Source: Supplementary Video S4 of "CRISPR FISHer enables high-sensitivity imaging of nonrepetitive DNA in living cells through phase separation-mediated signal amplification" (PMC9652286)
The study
The authors develop a CRISPR-based method for labelling chosen DNA sequences in living human cells. A nuclease-dead Cas9 and a guide RNA carrying RNA aptamers recruit fluorescent proteins to the target. They use it to follow chromosomal loci and DNA outside the chromosomes, such as small extrachromosomal circular DNAs.

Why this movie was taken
It belongs to a set (Videos S3-S5) following a circular DNA and chromosome 3 loci, apparently in HepG2 liver cancer cells. The label "Chr3Rep" is the paper's name for a repeated region at 3q29 (about 500 repeats). Red marks this locus, probably through tdTomato bound to the guide RNA; the fluorophore is not stated for this movie. Left: 3D view of the red channel in a gridded box. Right: tracks of the spots on X, Y, Z position axes (µm), with colour keys for time and for "Displacement Delta Length" (0 to 0.328). Z-stacks were recorded over about 5 min; the frame interval is not given. Scale bar (right) 5 µm.

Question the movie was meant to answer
How do the labelled chromosome 3 loci behave in space over the recording?

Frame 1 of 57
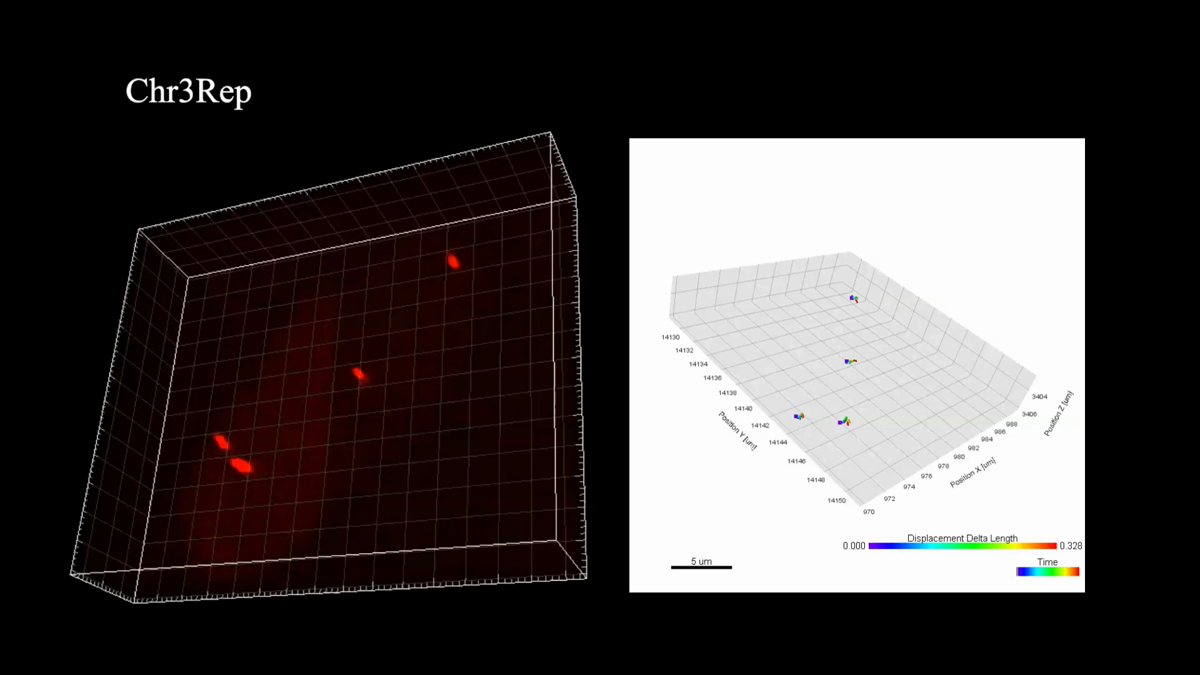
The system is the chromatin of living human cells, apparently HepG2, with one address lit up: Chr3Rep, a repeat array at 3q29. Nuclease-dead Cas9 finds the sequence through its guide RNA, whose aptamers recruit fluorescent proteins. About 500 repeats gather many complexes at one locus, so it stands out from unbound label. Interphase chromatin is a crowded, tethered polymer: a locus jiggles by thermal and ATP-dependent forces, but its neighbours and attachments usually confine it. The experiment asks how far each locus wanders in about 5 minutes.

Four compact foci are present, two of them a few micrometres apart and the others more distant. Unbound label probably forms the faint haze, which falls into two adjoining, nucleus-sized domains: a brighter one around the close pair and a much dimmer one around the middle and distant foci. The foci are therefore probably two chromosome 3 copies in each of two neighbouring nuclei, although no boundary marker confirms it. The close pair's spacing is wide for sister chromatids; replicated sisters at another locus lay about 1.2 µm apart in HeLa cells (PMC5424063). The larger focus of that pair may hold replicated sisters or simply more label.

The plot already shows the whole recording: each track spans only about a micrometre or less, as expected for confined chromatin. All four run in broadly the same direction from early to late, suggesting shared cell movement or stage drift beneath each locus's own jitter.

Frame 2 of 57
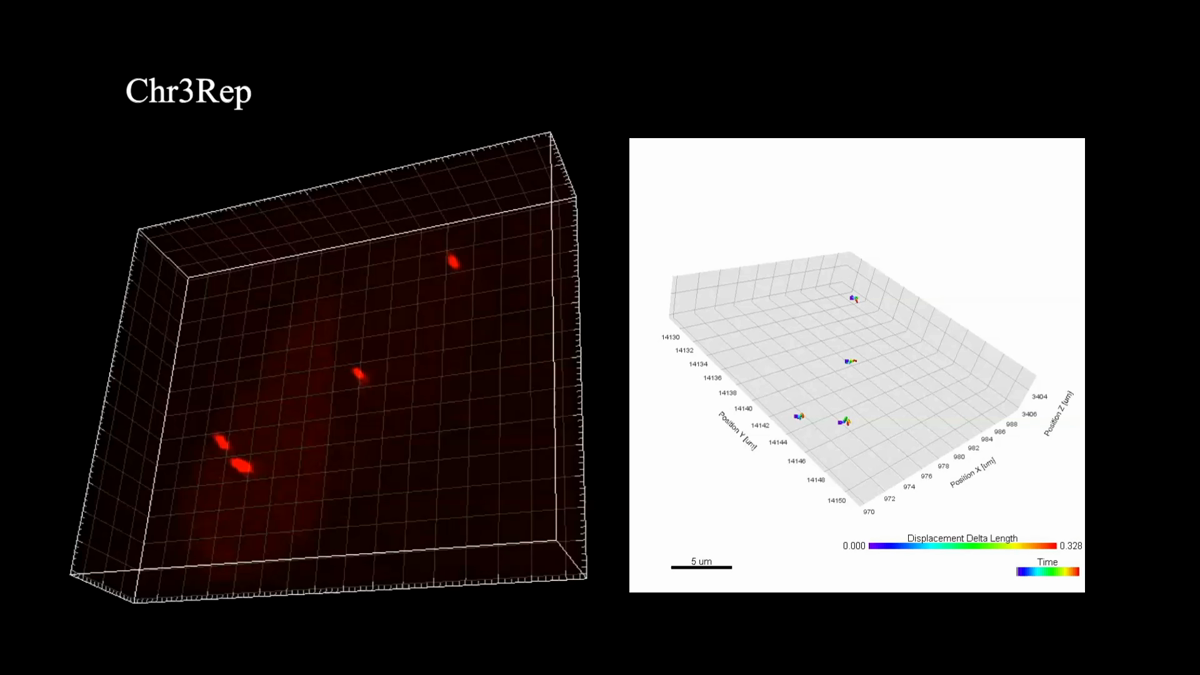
The four Chr3Rep loci appear unchanged over this interval: each focus keeps its position, and the spacing within the close pair does not change. The larger member of that pair remains a single body, so the frame gives no new evidence for separated sister chromatids.

This stillness says nothing about how mobile the chromatin is. Positions and outlines match so closely that both frames almost certainly show the same z-stack, and the step-length markers on the plot still read zero, as they should before any step has been recorded. A locus tethered within its chromosome usually makes small moves over short times, and those will only show when the next stack is sampled. The labelled complexes stay concentrated at the repeats.

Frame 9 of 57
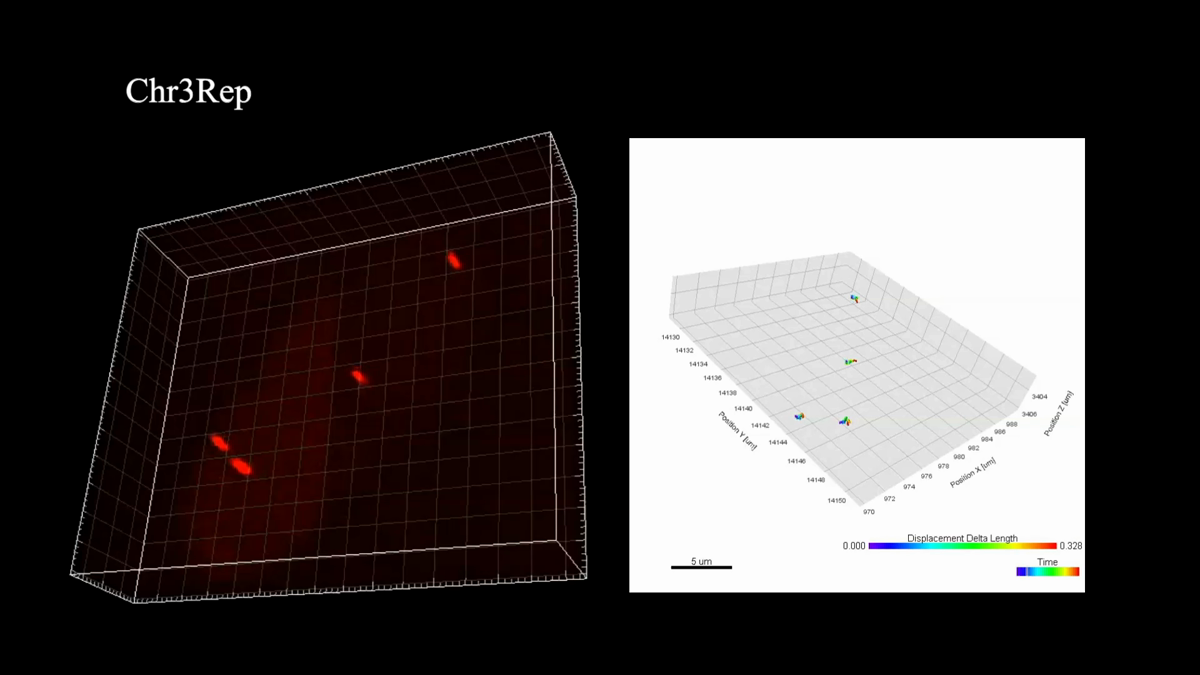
The Chr3Rep loci now jiggle in place by uneven, separate steps, as expected of chromatin tethered within its chromosome and crowded by neighbours. The smaller member of the close pair makes the biggest move, at about frame 6: its step marker reaches the top of the scale, about 0.33 µm, and the focus shifts away from its partner at the same moment. The distant locus steps by very roughly 0.2 µm at the first update, and the middle locus by a similar amount at the last one. The larger member of the pair hardly moves at all.

The loci take these steps at different times and in different directions, so local thermal and ATP-driven agitation probably dominates over any shared drift. Neighbouring copies can evidently differ in how far they move within the same minute.

Three of the foci lengthen along a similar axis, the larger one least, which suggests depth blur rather than chromatin stretching. The close pair's gap widens by only about 5% and the two neither merge nor clearly separate, consistent with two independently tethered copies.

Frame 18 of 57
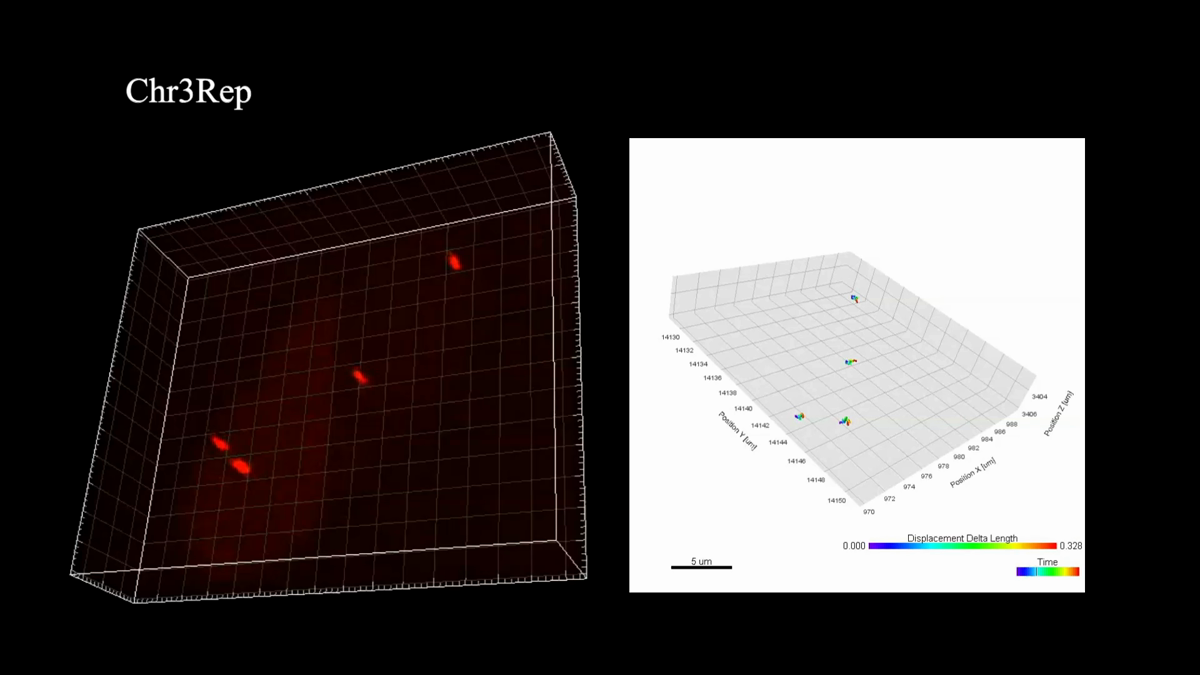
The four Chr3Rep loci stay local, and the one clear excursion reverses. Between frames 12 and 15 the smaller member of the close pair steps toward its partner, by very roughly 0.2 µm, and over the next update it moves most of the way back. The gap between the two therefore narrows by about a tenth and then recovers. The larger member again barely moves, and the distant and middle loci make small steps early and then almost none.

A step followed by a return is what a tethered locus would do, whereas a locus free to diffuse would tend to keep spreading from its start. Localisation error adds to such reversals, and the motion cannot say which attachment does the restraining.

The smaller member of the pair becomes slimmer midway and stays so, while its partner remains broad and unsplit. A slight change in depth or detected signal explains this more simply than 3q29 chromatin compacting, since the array is near the resolution limit. All four foci persist, so enough complexes remain on the repeats to mark each copy.

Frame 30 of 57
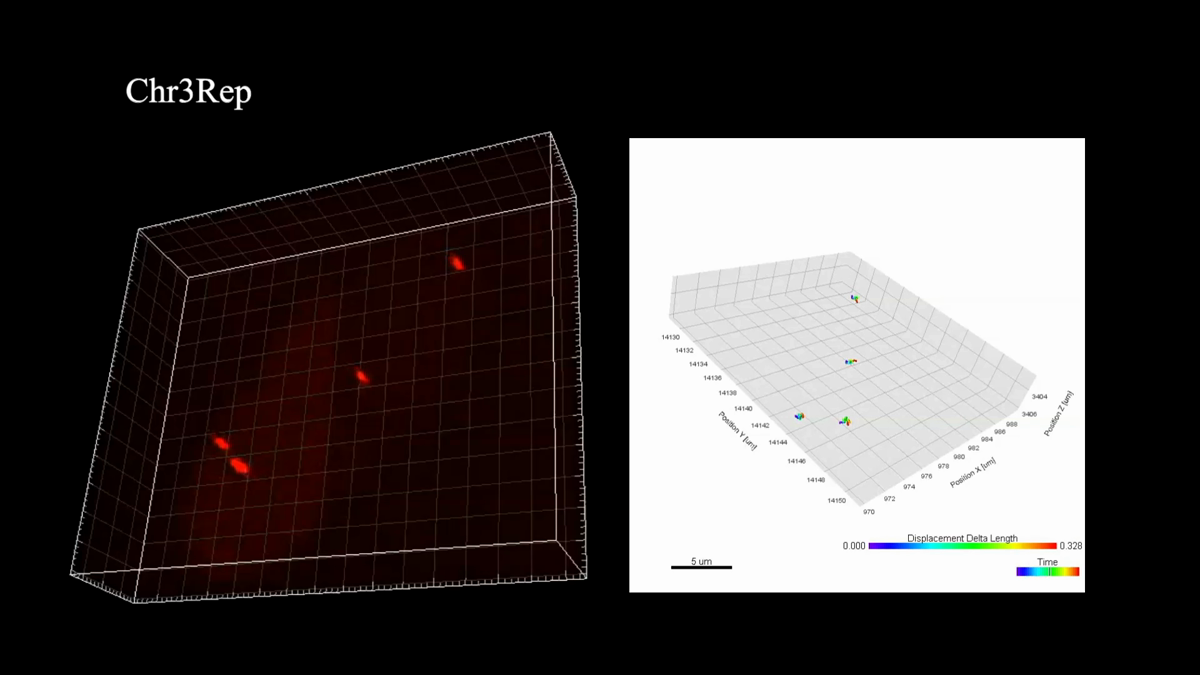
The larger Chr3Rep locus of the close pair, which had hardly moved from stack to stack until now, takes its first clear step. In the last update of this interval it shifts by roughly 0.2 µm toward its partner, and the distant locus steps the opposite way in the same update. Before that, the loci made only small moves. The gap within the pair narrows by about 7%, which lies within the range it has already covered, so this looks like local jitter rather than directed travel or pairing.

One shared translation of the stage cannot explain opposing steps. The distant locus probably lies in the neighbouring nucleus, so movement of one cell against the other could contribute, but the larger locus's own partner hardly joins in. Nuclear rotation and localisation error remain possible contributors. The broadly common direction of the whole tracks therefore does not hold at every moment.

All four foci cover less area than at the start of this interval, probably from bleaching or a change in depth, though some label exchange is possible. The larger locus stays broad and unsplit, so replicated sisters remain unproven.

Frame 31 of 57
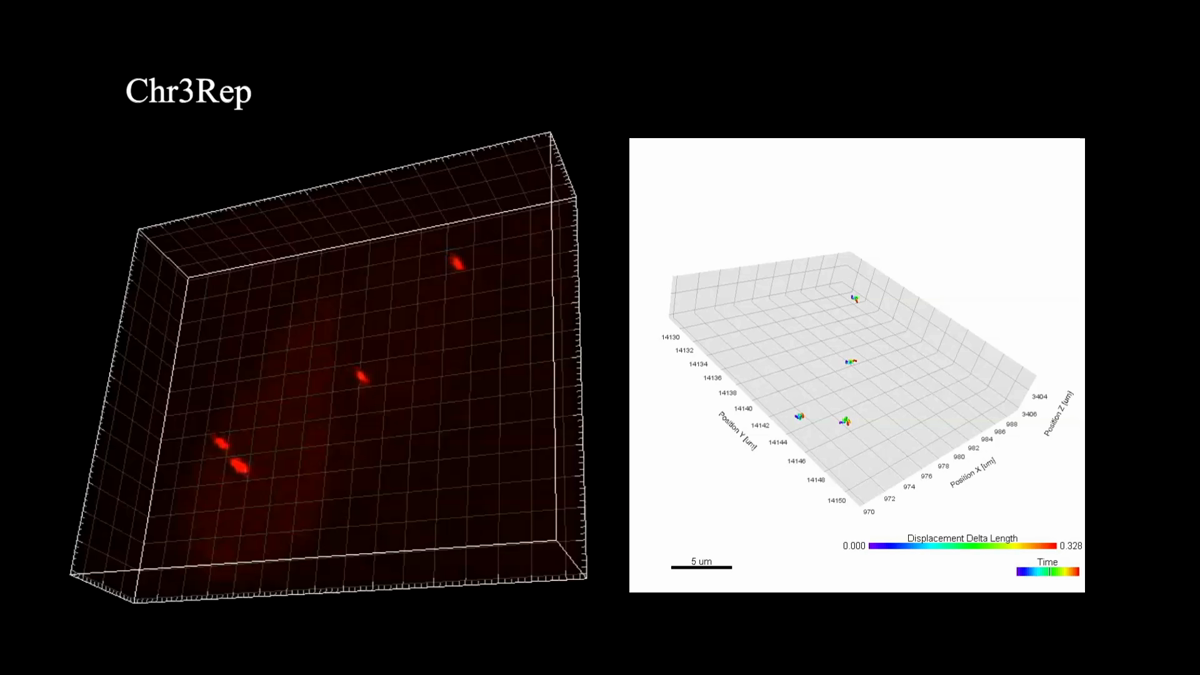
The four Chr3Rep loci show no new movement: every focus keeps the position and outline it had in the previous frame, and the close pair keeps the slightly narrower gap it has just reached. The match is close enough that the same z-stack is almost certainly being shown again. This frame therefore neither supports nor weakens the idea of the two copies drawing together, and it gives no measure of the forces on the chromatin.

Any sub-resolution jiggling of the tethered loci between stacks is simply not sampled here. The foci stay as distinct from the surrounding haze of probably unbound label as before, and the larger locus remains unsplit, leaving the sister-chromatid question open.

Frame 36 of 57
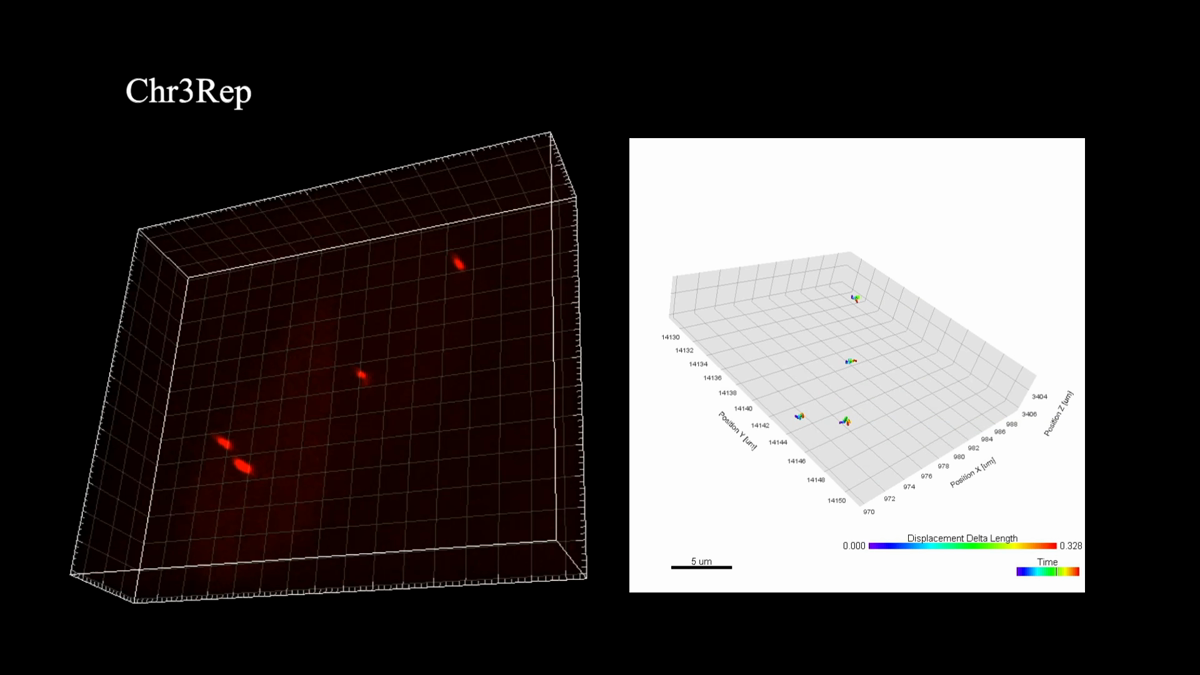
The Chr3Rep loci keep jittering locally, and the close pair takes its steps separately. The larger locus moves first, by roughly 0.2 µm, reversing its earlier step toward its partner and slightly widening the gap. Its smaller partner then shifts a similar way, which takes back part of that widening. Such reversals weaken any reading of the earlier narrowing as pairing, and fit two tethered loci agitated largely independently. Cell or stage drift may contribute to the later step, since the distant locus also shifts that way, but the middle locus hardly follows.

The distant locus first steps back, opposite to the larger one, and then forward again, so it too moves to and fro.

The middle focus goes on shrinking, as it has done little by little, and now covers about half its original area. All the foci have lost area since the start and the nuclear haze is dimmer too, so bleaching, perhaps with some depth change, explains this better than complexes leaving that one array. The haze appears to drop abruptly at the end, but the whole picture is refreshed by the video coding at that frame, so the real dimming was probably gradual. The larger locus stays unsplit.

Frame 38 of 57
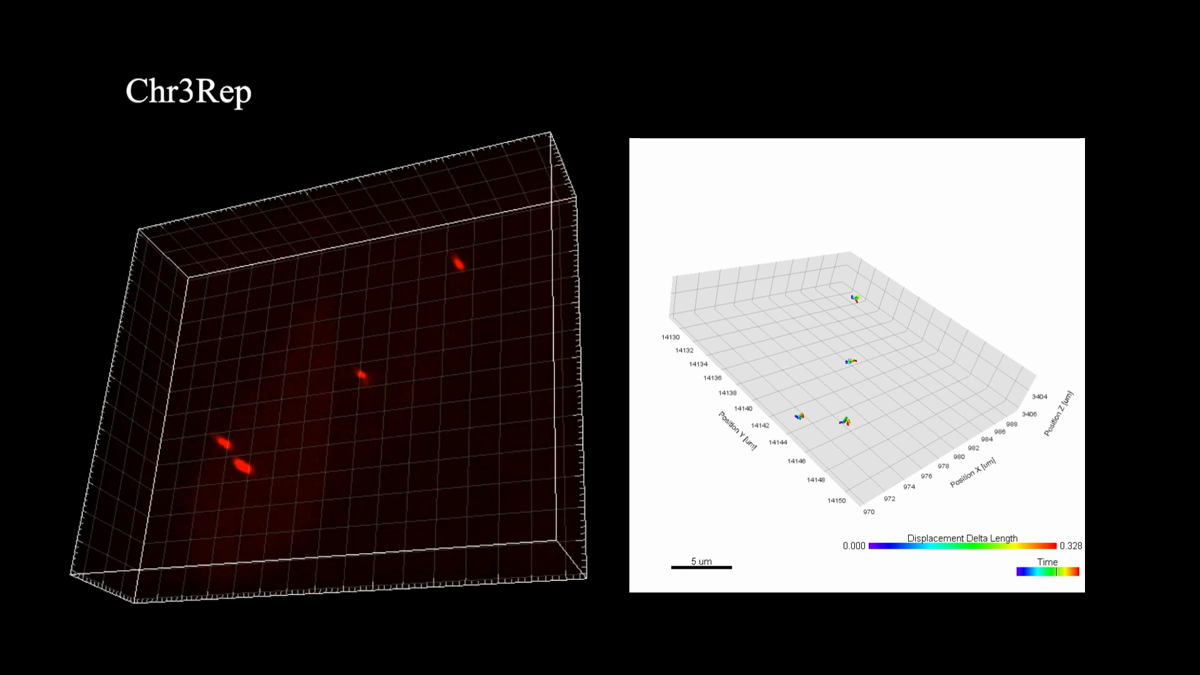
The four Chr3Rep loci make no resolvable move over these two steps. Each focus keeps its place and outline, and the close pair stays at the spacing it regained after its separate steps. That gap shows no renewed narrowing, so nothing here revives the idea of the two copies being drawn together.

The hold is too brief to count as new evidence for tethering. The image again looks like a single z-stack shown more than once, so chromatin jitter between stacks would simply not be sampled here.

The middle focus remains small but distinct. Its array therefore still holds enough labelled complexes to be detected, and the earlier shrinkage has not visibly continued. The larger locus is still one body, which leaves open whether it contains replicated sisters.

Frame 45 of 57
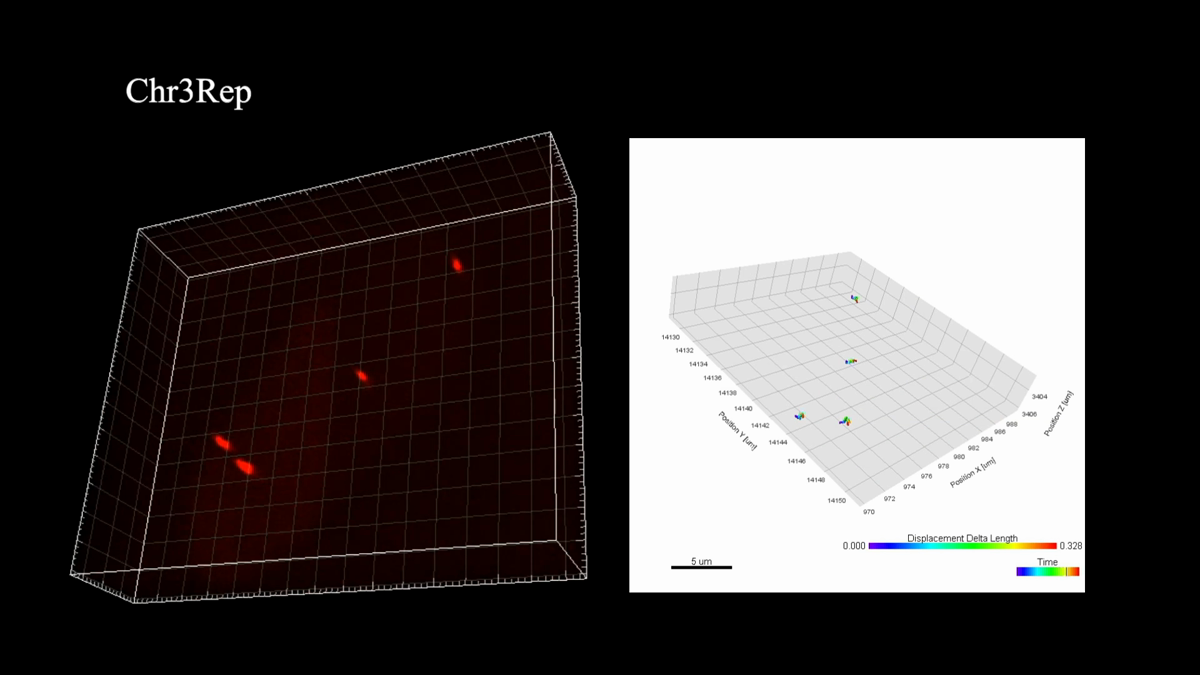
The Chr3Rep loci resume small, uncoordinated steps. The larger member of the close pair moves away from its partner early on, by very roughly 0.2 µm. Midway both members shift apart, so the gap widens further, and it then partly closes as the larger locus steps back and the smaller one moves toward it. The pair ends about a tenth farther apart than at the start of this interval, and slightly beyond its earlier range. The distant locus shifts the opposite way early and stays near there, so a shared translation cannot explain both. A step that partly reverses fits agitation of tethered chromatin better than active separation of the copies, although localisation error remains a sizeable part of such small moves.

The middle focus stays small but distinct, with no clear recovery of signal. The distant focus also becomes a little smaller, in keeping with gradual bleaching. All four arrays keep enough complexes to be tracked, and the larger one remains unsplit.

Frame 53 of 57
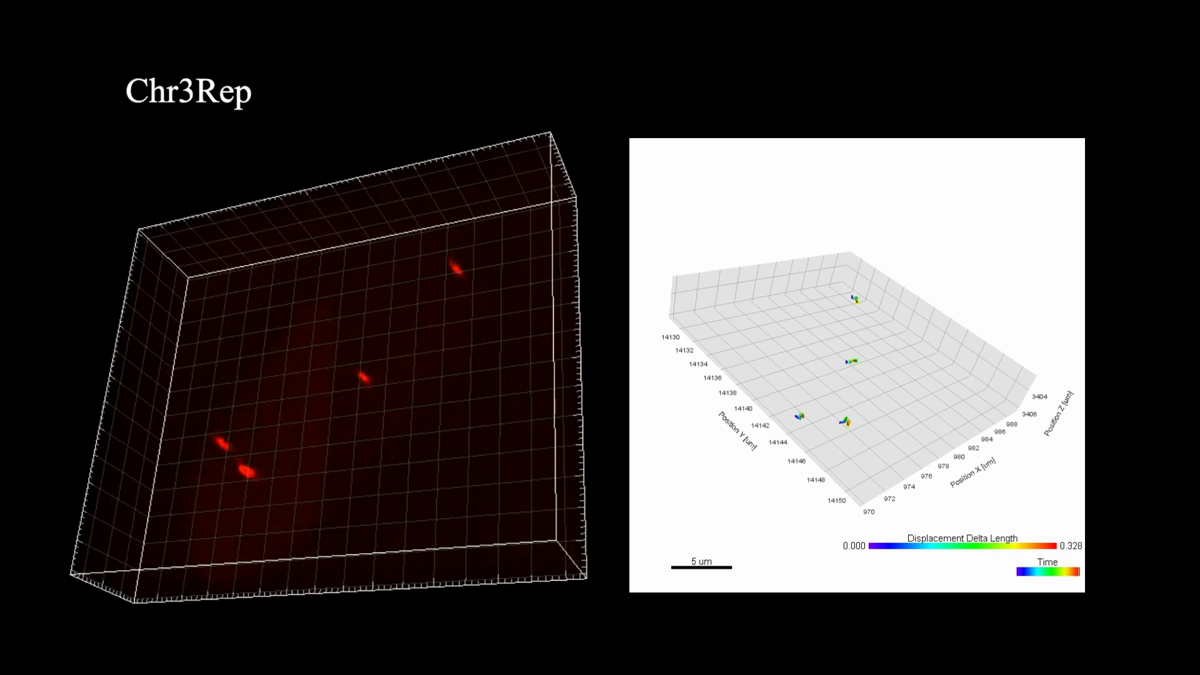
The Chr3Rep loci keep making small, uneven steps, and the gap within the close pair widens again, by very roughly 0.2 µm. The larger locus accounts for most of this, moving away from its partner while the smaller one stays nearly in place. This renewed step weakens my frame 45 reading that the larger locus was simply springing back: slow drift within its confinement zone is also possible. Nothing shows that the two copies are being actively pushed apart.

The distant locus creeps the same general way and the middle one follows slightly, later in the interval. Some cell, nuclear or stage motion may therefore be shared, but the nearly stationary smaller locus shows that one common translation cannot explain everything.

The distant focus turns slimmer and more tilted, more likely a change in depth or signal than chromatin being stretched. The larger locus remains one body, so replicated sisters are still unresolved.

